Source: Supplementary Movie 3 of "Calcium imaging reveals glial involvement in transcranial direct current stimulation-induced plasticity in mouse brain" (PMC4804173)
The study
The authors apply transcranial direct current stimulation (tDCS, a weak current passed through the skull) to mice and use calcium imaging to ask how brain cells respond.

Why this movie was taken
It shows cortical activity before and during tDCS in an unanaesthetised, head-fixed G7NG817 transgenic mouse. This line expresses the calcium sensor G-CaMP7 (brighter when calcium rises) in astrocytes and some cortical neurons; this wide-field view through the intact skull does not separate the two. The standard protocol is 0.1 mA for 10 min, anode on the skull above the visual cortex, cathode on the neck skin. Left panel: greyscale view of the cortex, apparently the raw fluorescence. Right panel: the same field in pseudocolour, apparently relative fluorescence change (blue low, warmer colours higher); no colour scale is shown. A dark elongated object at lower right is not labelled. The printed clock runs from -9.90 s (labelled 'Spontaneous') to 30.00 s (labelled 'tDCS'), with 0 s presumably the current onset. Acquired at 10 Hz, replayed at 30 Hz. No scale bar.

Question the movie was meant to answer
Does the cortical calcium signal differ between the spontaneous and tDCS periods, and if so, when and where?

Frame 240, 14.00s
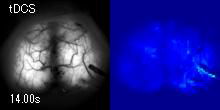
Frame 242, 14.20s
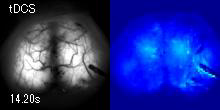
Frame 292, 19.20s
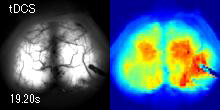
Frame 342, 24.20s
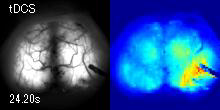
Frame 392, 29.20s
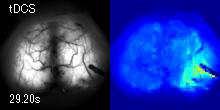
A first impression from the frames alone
A local zone beside the probable anode appears only in the second episode and outlasts the cortex-wide surge. Seen: at the 6.0 s peak (frame 160) the medial foci dominate and cortex beside the object is not the strongest. By frames 263-274 the whole-cortex level is broadly similar or moderately higher, yet a wedge around the object now matches or exceeds the foci. It is the strongest region at 19.7-22 s and remains distinct at 30.0 s, after the opposite hemisphere has mostly faded. Because the pattern differs at comparable overall levels, it is not simply a scaled copy of the first response. Inference: a locally polarised territory may accumulate calcium with a delay of many seconds (astrocyte store release, potassium build-up or slow depolarisation) on top of a shared arousal drive. Against this, the medial border is straight and the inner edge jagged, so a change in electrode gel, bubbles or local blood volume may contribute.

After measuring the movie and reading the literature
Calcium glow near electrode starts early, fades slowly
In one recording from one awake mouse, brain fluorescence beside the stimulating electrode was already higher than at the matching spot on the other side within the first second of current, grew further in the second episode, and faded more slowly there than elsewhere; why is untested.

What could not be tested comes first: there is no polarity reversal, no electrode-without-current trial, no calcium-insensitive channel and no second responding mouse among the movies. Cause and cell type are therefore untested; everything below is one trial in one animal.

When current passes through an anode over visual cortex, fluorescence rises across the dorsal cortex in two episodes. The first reader thought that cortex beside the electrode joined only in the second and then outlasted it.

The outlasting is seen. After the 20 s peak, 470 of 775 pixels near the electrode tip take at least 4.5 s to fall by half, against 13 of 947 far away on the same side and 0 of 2316 in the opposite hemisphere. Greyscale pixels that never saturate agree: 5.0 s in the wedge, 3.0 s in left posterior cortex. Subtracting the level already present at 12-14 s shrinks the gap (4.4 vs 2.6 s; all near pixels 3.4 s), so part of it is a standing offset. The excess fades with distance from the tip, and image drift is negligible.

The late start is not. The wedge is twice its mirror within a second of onset (11.1 vs 5.6%) and at 12-14 s (11.1 vs 5.7%); a broad bilateral event hides this at 6 s (17 vs 14%). What is special to the second episode is that the wedge overtakes the medial foci.

Does one rule explain both? Only partly. A scaled mirror signal plus a slow memory of it, fitted to the first 14 s, predicts the second episode well in the wedge (R2 0.93-0.97), but fits the first episode poorly (0.36-0.44), where a constant step at current onset does better (0.76) and then fails later (0.03). A small onset offset, possibly optical or vascular, plus a stronger slow calcium response near the anode would suit both; that combination was not tested.

Two other movies show no such zone: an IP3R2-deficient mouse under current (anaesthetised, dim) and tail pinch without electrode, whose late lateral signal is bilateral. The paper finds slow tDCS responses in astrocytes, not neurons, which makes an astrocyte source plausible.

Fig. 1d pictures this recording, with anodal residue still at 40 s. Group amplitudes lean to the anode, P=0.30; Supplementary Figs 5 and 6A lean likewise, 6B and 11A do not. The nearest paper is the source itself. What remains is the gradient and slow fade in one trial, which the eight existing recordings could settle.

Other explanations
1) Local haemodynamic or optical change under the gel, alone or on top of the calcium surge, about 25%. For: the step-like offset at current onset; straight, stepped medial border; Supp. Fig. 12 draws a gel dome over the skull. Against: the later excess rises and falls with the surge, a step or step plus ramp cannot predict it (R2 0.03-0.05 wedge), vein contrast steady at one of three rows, no such step in the one IP3R2-/- tDCS movie; hyperaemia would darken (established knowledge).
2) Ordinary regional or left-right difference unrelated to current, about 15%. For: in tail pinch, medial cortex fades (195 to 114) before lateral (202 to 152). Against: bilateral there, one-sided and tip-centred here.
3) Additional delayed local process in the second episode (first reader), about 12%. For: tip residual at 16-18 s under every model, step-model residual of 85 AU at 22-24 s. Against: asymmetry at 0.3 s and 12-14 s; wedge largely predicted by the leak model without it.
4) Motion, codec or colour scale, about 3%: registration and greyscale agree against it.

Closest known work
Nearest: PMC4804173 (source, opened): same recording pictured; anodal and contra-anodal amplitudes compared, not significant. Left over: the distance gradient, slower fade and the early asymmetry in this one trial.
PMC6751370 (opened, passages): same line, 0.1 mA tDCS, Ca2+ plotted ~3 mm anterior to the anode, 39.7%, n=4; no mirror comparison in those passages.
PMC6727068 (opened, passages): anodal pulsed current; low intensity evokes large calcium responses only in astrocytes, alpha-1 dependent; no wide-field map in those passages.
PMC12521246 (review, opened, passages): cites the 2016 result as cortex-wide, lists vascular effects of current.
PMC11405283 (abstract only): direct electrical stimulation gives slow or sharp astrocyte Ca2+ responses.

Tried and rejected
My first version said nothing new need switch on in the second episode. Scoring the episodes separately weakened this: the high R2 (0.98) came from the large second surge; inside the first episode the leak model fits only 0.36-0.44. Rejected: gain alone; step or step plus ramp alone; motion; colour-ceiling as sole cause of slow fade. 'Twice as slow' holds only without floor correction (wedge 5.0 vs 3.0 s; corrected 4.4 vs 2.6; all near pixels 3.4). 305 of 775 near pixels do not fade slowly. In the first episode neither near ROI falls to half before 14 s, left posterior at 5.6 s, anterior right 3.4 s. The 0.3-1 s excess partly lies in a medial posterior strip (R/L 1.49), so its source may differ. Vein contrast is inconclusive.

